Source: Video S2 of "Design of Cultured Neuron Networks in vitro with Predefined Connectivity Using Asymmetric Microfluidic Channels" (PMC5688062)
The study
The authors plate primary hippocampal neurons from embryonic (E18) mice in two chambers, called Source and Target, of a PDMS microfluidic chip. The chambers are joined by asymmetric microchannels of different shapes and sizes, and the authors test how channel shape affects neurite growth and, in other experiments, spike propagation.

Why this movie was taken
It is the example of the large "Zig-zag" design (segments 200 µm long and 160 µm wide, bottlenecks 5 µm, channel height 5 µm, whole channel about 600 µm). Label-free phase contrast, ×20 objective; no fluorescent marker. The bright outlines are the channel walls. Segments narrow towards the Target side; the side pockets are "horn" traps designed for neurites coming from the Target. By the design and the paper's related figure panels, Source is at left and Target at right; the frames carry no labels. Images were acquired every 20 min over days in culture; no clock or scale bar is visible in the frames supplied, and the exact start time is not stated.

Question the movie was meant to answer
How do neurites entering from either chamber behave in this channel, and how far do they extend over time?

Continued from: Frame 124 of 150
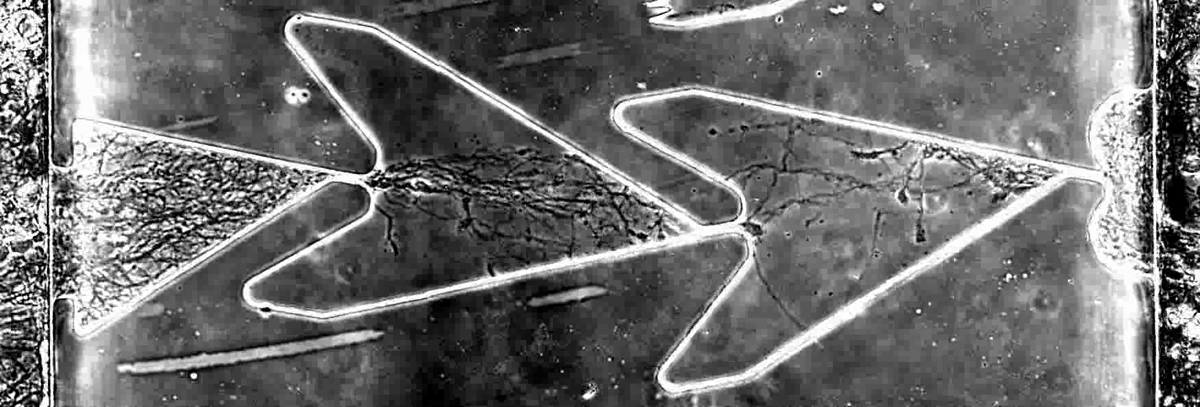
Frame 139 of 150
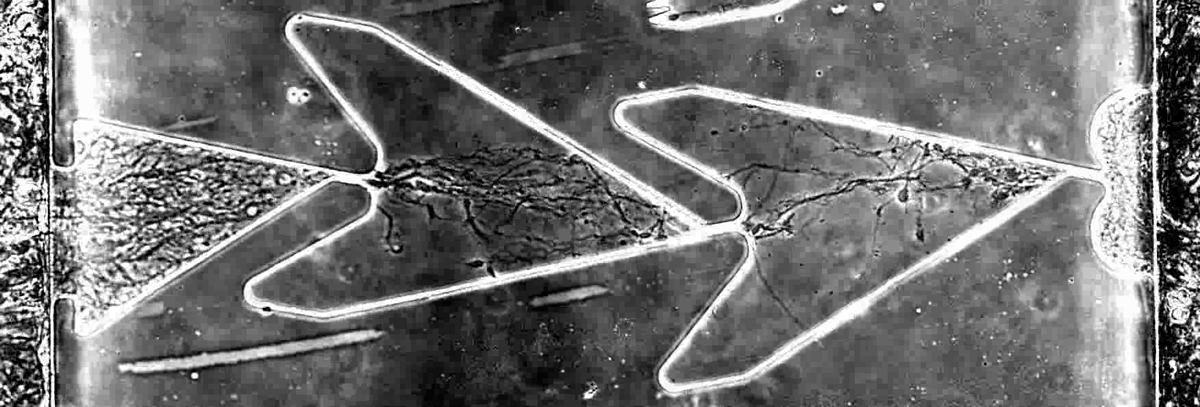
The link between the two populations is consolidating into one main bundle across the last segment. The path taken by the neurite from the second bottleneck to the Target shaft was thin and partly broken, but it becomes a coarse, nearly continuous cable over these 5 h, mostly in the last 2.5 h. New tips also fan out at the opening, so followers probably emerge there and adhere to the existing path, though Target neurites bundling from the other end would look the same.

Side routes change meanwhile. The strand rising to the upper wall fades. The neurite rising from the lower wall keeps its course, and its upper end turns to reach the rounded swelling. The neurite at the upper horn's mouth is now a row of beads that do not move, so it remains untrapped and may be degenerating.

In the second segment, the pruned stub lengthens by about 15 µm toward the lower wall, so that loss was at least partly reversible. Beside the remnant there, a separate dark body appears on a process running along the wall. The branch toward the lower horn has stalled with a curled, knobbed tip. Rounded cells shift in the Target chamber without entering.

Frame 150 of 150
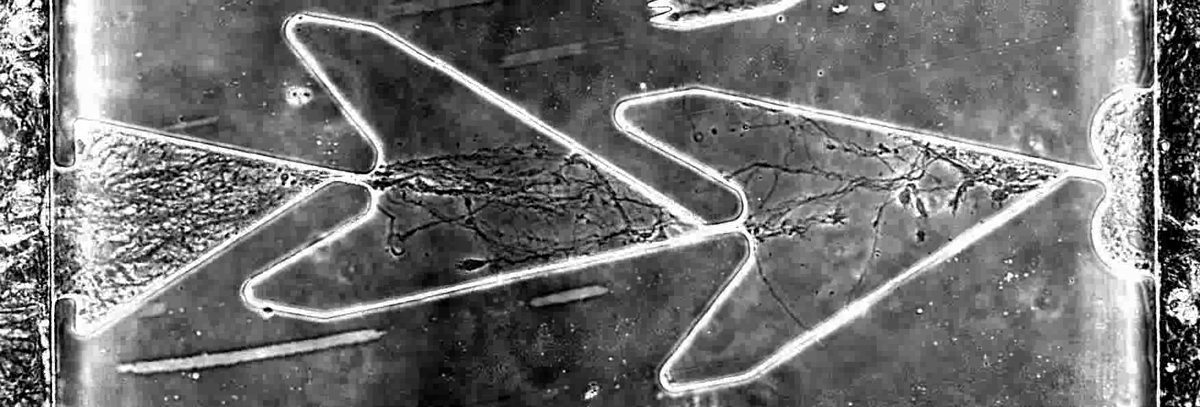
New tips keep emerging from the second bottleneck while the cable beside them loosens. A process in the tuft at the opening grows about 35 µm toward the Target, some 20 µm of it in the first hour, then slows with a spread tip. The cable persists but separates into two or three thinner strands, so the earlier consolidation was not lasting; a slight focus change may contribute. The neurite from the lower wall to the swelling is now distinct along its whole course. Local detachment and regrowth probably shift adhesion and tension among the strands.

In the second segment, most Source neurites still converge on the bottleneck, but a process grows back about 20 µm from an oblique crossing to the knobbed branch. Near the lower wall, the dark body enlarges into a spindle about 15 µm long, blunt toward the lower horn, with its process running back toward the bottleneck. It may be a large growth cone or a squeezed cell.

By the end, Source neurites have probably passed both bottlenecks, while no Target neurite can be identified in the second segment. Neither horn shows clear trapping, so this one channel suggests one-sided growth without proving its mechanism.

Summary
Hippocampal neurons outside the channel send in neurites led by growth cones, whose actin edge explores while microtubules extend behind. Times are nominal minimums: in three steps (frames 53 to 54, 57 to 58, 96 to 97) cells and neurites rearrange as much as in a few ordinary hours, so recording was probably interrupted. At the start, a dense Source mesh fills the first segment and a few neurites have passed its bottleneck, while Target neurites have just entered the last segment. Growth comes in pauses and runs. A Source leader crosses open floor by 8 h, then follows the lower wall toward the second bottleneck by about 14 h. The longest Target neurite reaches the corner beside that bottleneck by about 19 h, when two processes, probably Source neurites, appear beyond it and one crosses the Target shaft. More Source branches run to the bottleneck at about 29 h. At about 40 h a growth cone travels from the bottleneck side to the Target shaft. Until about 50 h, strands bundle, loosen, withdraw and regrow rather than settle into one stable cable.

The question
The movie answers this partly. Source neurites fill the first segment, cross the second (frames 25, 42, 90) and probably pass both bottlenecks (frames 59, 122), covering some 450 µm of the roughly 600 µm channel. Target neurites cross most of the last segment to the second bottleneck (frames 54 to 57), about 200 µm, but none can be identified in the second segment by frame 150. This favours Source-to-Target growth. Guidance is imperfect: neurites cross open floor and leave walls. One neurite of uncertain origin enters the upper horn's mouth (frame 109), stalls and turns into stationary beads, so trapping is not shown. Mixed origins, recording gaps, a Source head start and a single channel limit the conclusion.

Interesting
1. Source neurites arrive in many, Target neurites in few. The asymmetry may partly reflect Source's head start, cell number or wide entrance, rather than the horns. In the same paper's chain of plain triangles, which has no horns, a long neurite also appears to cross toward the Target while Target neurites stay in their last segment. I am moderately confident. Reversing the channel with matched plating, and removing the horns, would separate these causes.

2. Later neurites may follow pioneers. The clearest case is the growth cone that creeps along a process already leaving the second bottleneck, then runs about 45 µm in 1 h and joins the Target shaft (frames 113 to 122); the same path later thickens into a cable (frame 139). The run is clear, its Source origin is inferred. Sparse labelling of each chamber in a different colour, cutting the pioneer by laser, or blocking L1 or NCAM would test this.

3. Established strands remain unstable. A steep strand in the second segment loses its span, then its stub lengthens again (frames 124 to 139), and the bridge cable loosens by frame 150. In other cultures, axon shafts zip and unzip as adhesion competes with tension (PMC5478281); local degeneration is also possible, as are focus changes for the cable. I am fairly sure of the remodelling, unsure of its cause. Continuous imaging with membrane and microtubule labels, while varying adhesion or inhibiting myosin II, would help; calcium imaging would show whether the links work.

